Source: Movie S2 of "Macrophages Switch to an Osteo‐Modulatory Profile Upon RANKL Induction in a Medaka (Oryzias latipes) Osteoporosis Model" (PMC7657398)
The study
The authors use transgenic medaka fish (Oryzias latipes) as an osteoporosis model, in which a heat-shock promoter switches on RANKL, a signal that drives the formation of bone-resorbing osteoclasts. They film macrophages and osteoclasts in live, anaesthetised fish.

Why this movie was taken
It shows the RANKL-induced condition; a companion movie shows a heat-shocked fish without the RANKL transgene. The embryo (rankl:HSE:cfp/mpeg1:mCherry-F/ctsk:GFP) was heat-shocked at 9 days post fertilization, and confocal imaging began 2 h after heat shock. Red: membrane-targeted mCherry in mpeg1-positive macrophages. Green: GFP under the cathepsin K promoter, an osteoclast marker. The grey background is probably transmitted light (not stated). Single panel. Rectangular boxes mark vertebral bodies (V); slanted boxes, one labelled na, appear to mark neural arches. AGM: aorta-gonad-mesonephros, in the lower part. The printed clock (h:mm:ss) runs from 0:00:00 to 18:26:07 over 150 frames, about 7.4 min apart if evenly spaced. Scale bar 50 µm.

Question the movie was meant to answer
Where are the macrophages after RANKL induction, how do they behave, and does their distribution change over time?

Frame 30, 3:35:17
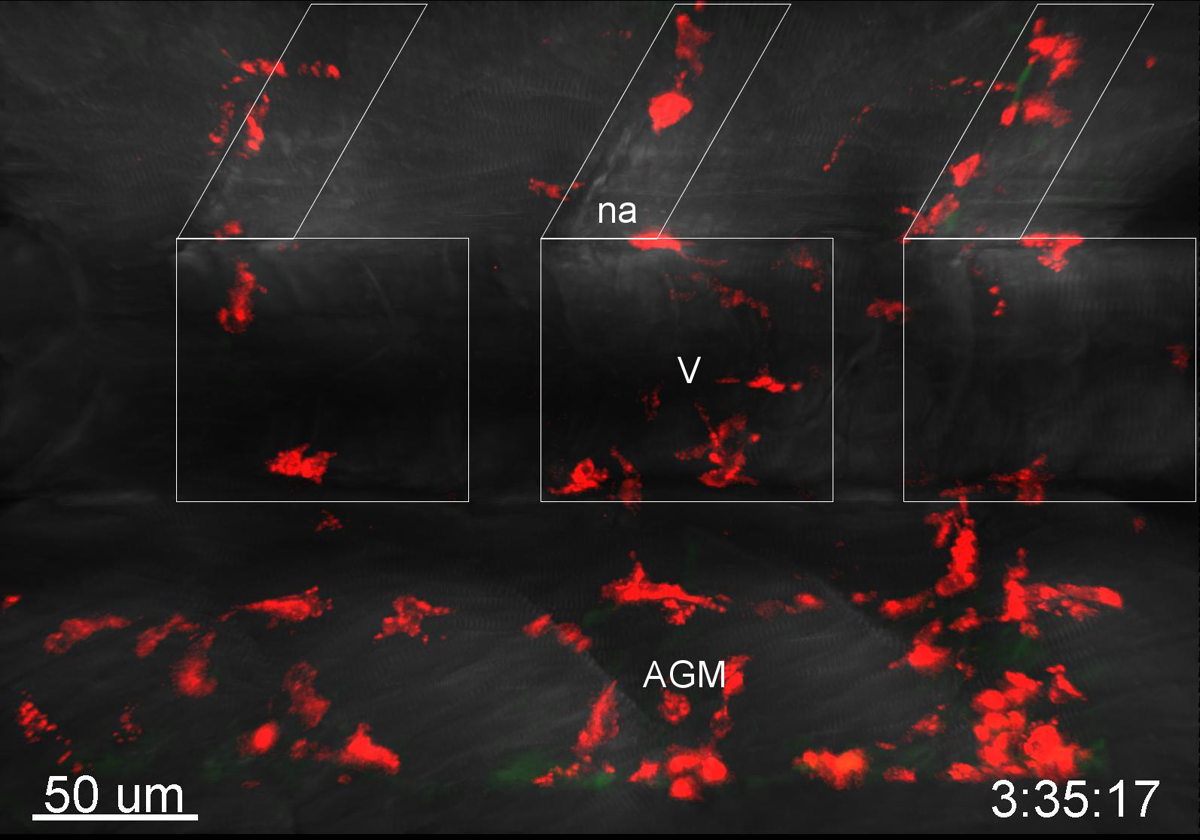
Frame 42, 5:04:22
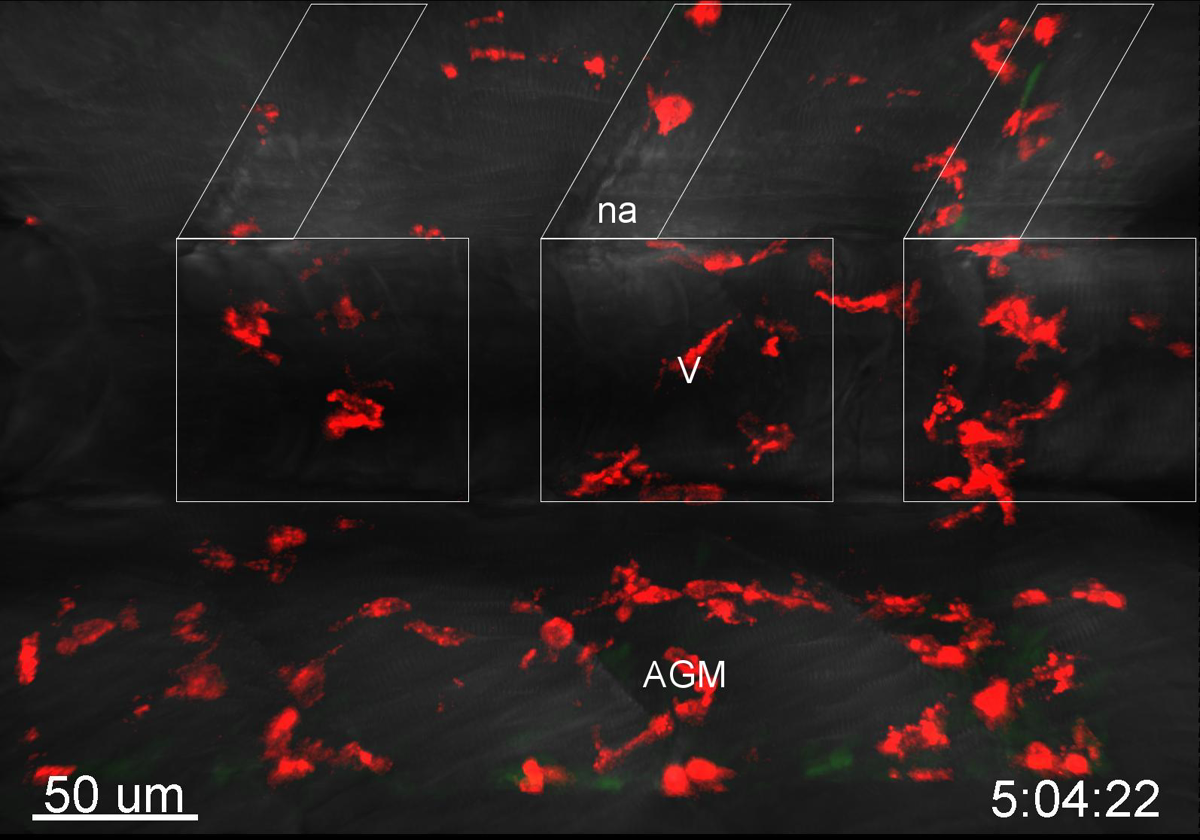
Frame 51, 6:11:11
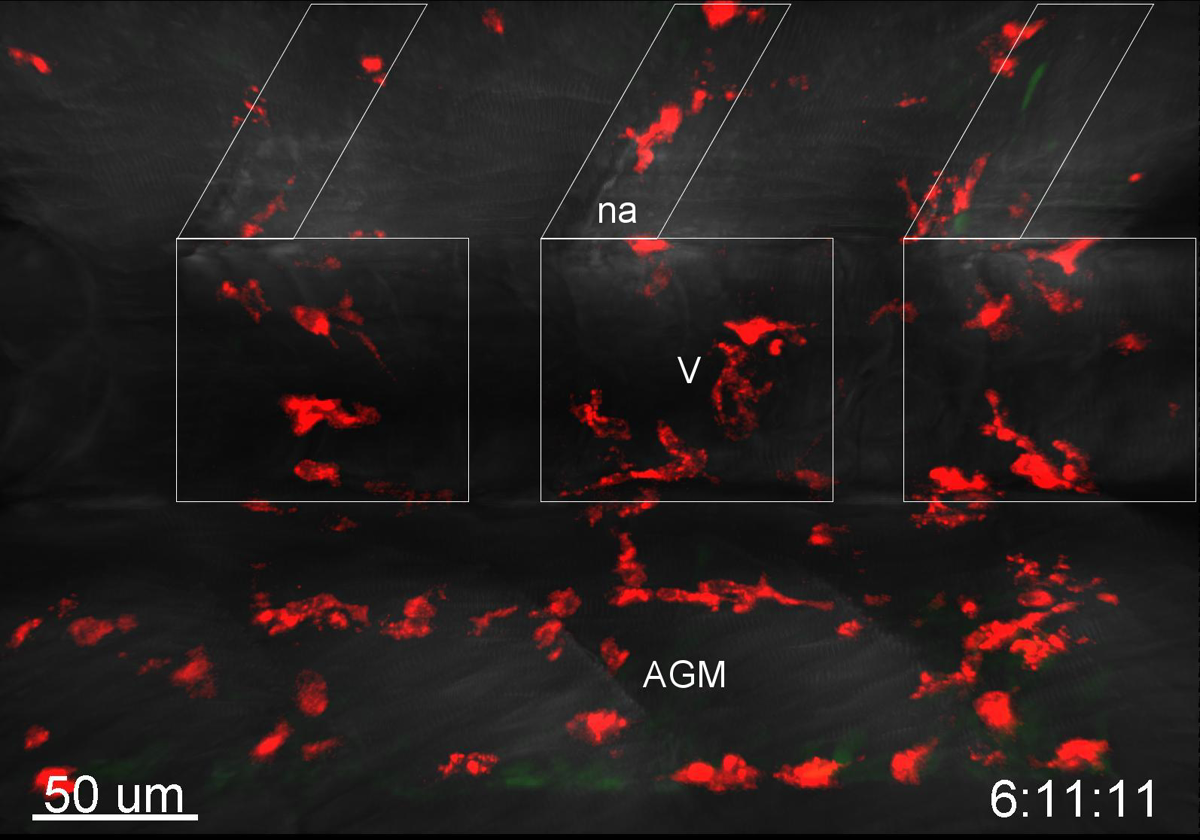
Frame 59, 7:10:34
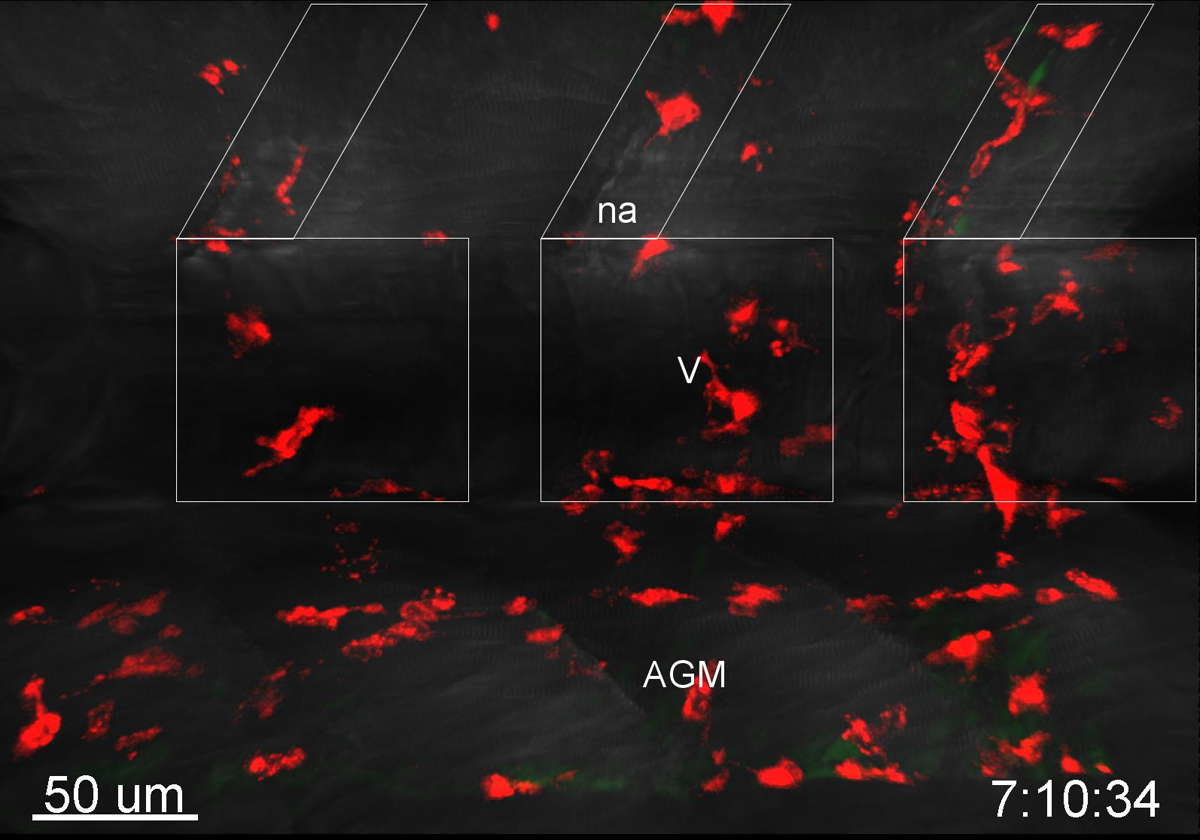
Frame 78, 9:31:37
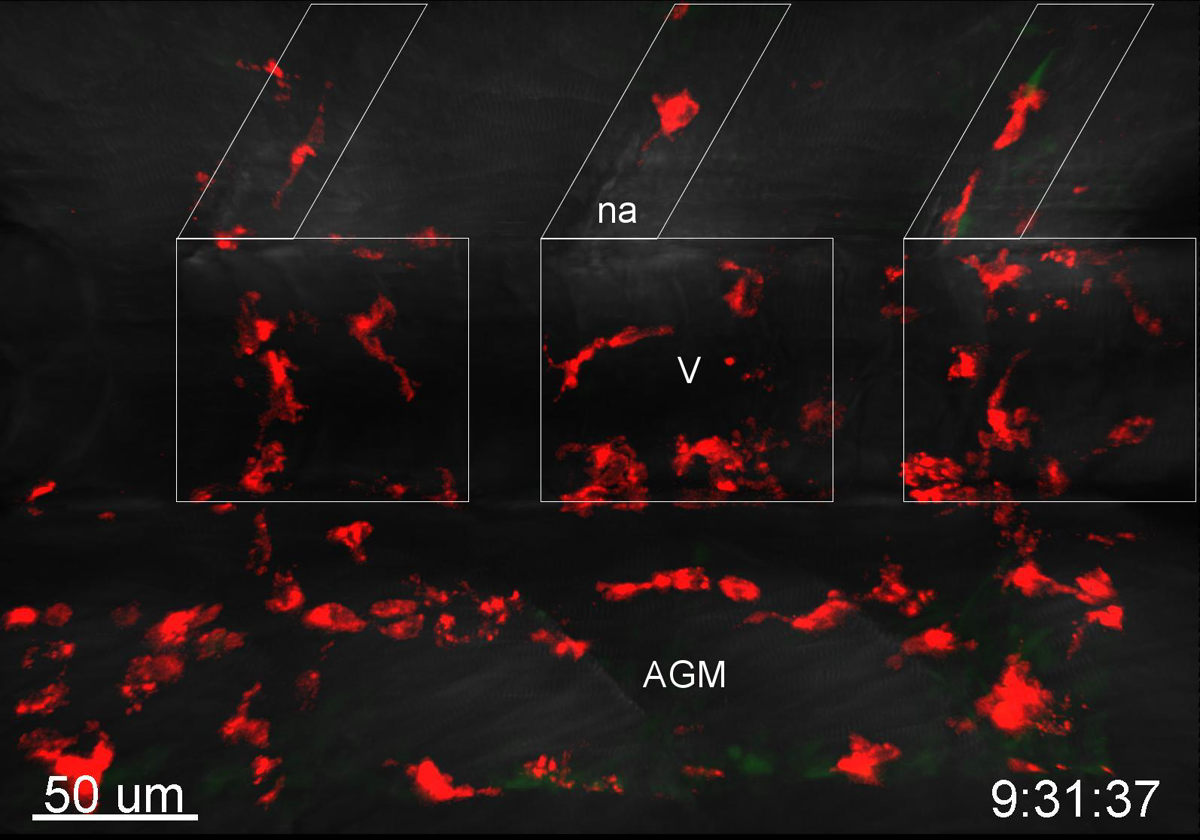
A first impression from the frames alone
Macrophage crossings recur at one corridor per segment. Seen: columns below the crowded body form near the same ventral corner at about 3:35, 7:18, 13:21, 14:36, 16:05 and 17:41-18:26. The other two bodies are also approached mainly near the corresponding corner or third of the body. Cells go both ways through the crowded body's corridor. The notes describe chains, but not this repeated segmental position. Inference: a fixed structure such as an intersegmental vessel, a myoseptum or a matrix strand may set the gateway, rather than cells following each other by chance.

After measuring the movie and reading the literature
Macrophages favour one strip under two vertebrae
In one fish with a bone-loss signal switched on, immune cells between the tissue below the backbone and the vertebrae gathered in the same narrow strip under the front part of two of three vertebrae, about where another figure shows a small bony outgrowth.

First, what fails. The claim of one corridor in each segment holds in at most 2 of 3 segments of a single fish, it did not repeat in the two other movies I could measure, and the proposed fixed gateway cannot be tested because no vessel, septum or bone is labelled.

What is seen: after RANKL induction macrophages move between the AGM and the vertebral bodies. In the gap, red signal under the middle and right bodies peaks 18 and 32-36 um in from the left edge of each. A window covering a quarter of a segment holds 58% and 63% of it, against 26% under the left body. Of 28 merged objects that span the gap in one frame, 21 are in the window: 6 of 6 middle, 12 of 16 right, 3 of 6 left. Likeness between the two clear segments is marginal (r=0.74, 4.9% of shifts as good). Each has two columns plus one elsewhere, and three of the quoted times under the right body belong mainly to a separate strip at its box corner. One ascent and one descent look real, without certain cell identity.

What may cause it: source Fig 5E shows a mineralized ventral process under the front part of each body. Macrophages are known from this paper to go to mineralized bone, and on the ventral edge they crowd the same window in all three segments. Gap signal follows that edge (r=0.70) rather than the AGM row (r=0.20). The strip may thus be little more than the ventral arch attracting cells, as the neural arch does. This is inference: the figure is from older fish, the left body has edge crowding without the strip, and no lead or lag ties gap to edge. Dim ctsk:GFP strands lie near both strips, but their alignment is not beyond chance and the right one brightens after traffic begins.

Elsewhere: the no-RANKL movie has too little gap traffic to show whether the place pre-exists. In S3 and S4, which begin later, gap signal does not align with the bone edge.

In print: the paper states AGM origin and draws tracks with vertical columns in Supplementary Fig S1A without comment that I found. Fixed entry along vessels is known for microglial precursors. What is left as new is a measured position in two segments of one movie. It is a modest pattern with a probable ordinary cause.

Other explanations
(1) Non-bony fixed gateway: vessel, myoseptum or strand, about 25%. The needed test, labelled endothelium or septa and ablation, cannot be run here. For: dim ctsk:GFP strands near the strip in two segments; macrophages sit on the right-hand one in frames 142-150. Against: alignment is not better than chance (right r=0.56, 8.6% of shifts; middle r=0.20, 21%), the middle segment's strongest green in the gap is at +158 px, the right strand brightens late whereas traffic starts by frame 30, and visible muscle boundaries slope across other positions. The strand could also be the forming arch itself.
(2) Chance, a few resident cells, or cells following each other, about 20%. For: 2 of 3 segments, 28 merged events, r=0.74 only marginal. Against: the window is above 25% in all four time blocks in both segments (0.46-0.88). Note the left body was also 0.54 in the first block, falling to 0.18-0.32.
(3) Projection or optical effect, about 5%. Against: cells are seen elsewhere in the gap.

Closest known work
Nearest opened: PMC7657398 (source). Same: macrophages from AGM to bone, tracks drawn. Left as new: only the position measured in 2 of 3 segments of one movie, and its two-column form.
PMC8651297 (opened by keyword): microglial precursors enter zebrafish retina along labelled hyaloid vessels through a fixed opening. Same idea of a fixed entry; differs in tissue, and the guide is shown there but not here.
PMC8911226 (opened by keyword): collagen at medaka neural and hemal arches, osteoclast motility; no macrophage route in passages read.
PMC4770141 (opened by keyword): same RANKL model, osteoclasts on bodies and neural arches; no route in passages read.
PMC9042226 and PMC9326176: search abstracts only; lymphatic cells helped by intersegmental arteries, and Ctsk-positive non-osteoclasts.

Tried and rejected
One corridor per segment: rejected (left body flat; two or more columns elsewhere). AGM row as source of the pattern: rejected (27-32% in window; r=0.20). Green strand as proven guide: rejected (8.6% and 21% of shifts as good). Gap-to-edge lead or lag as proof of flow: none found. Replication in S3 and S4: not found. Full cell tracking was not attempted at 7.4-min intervals. The S1 control cannot test position.

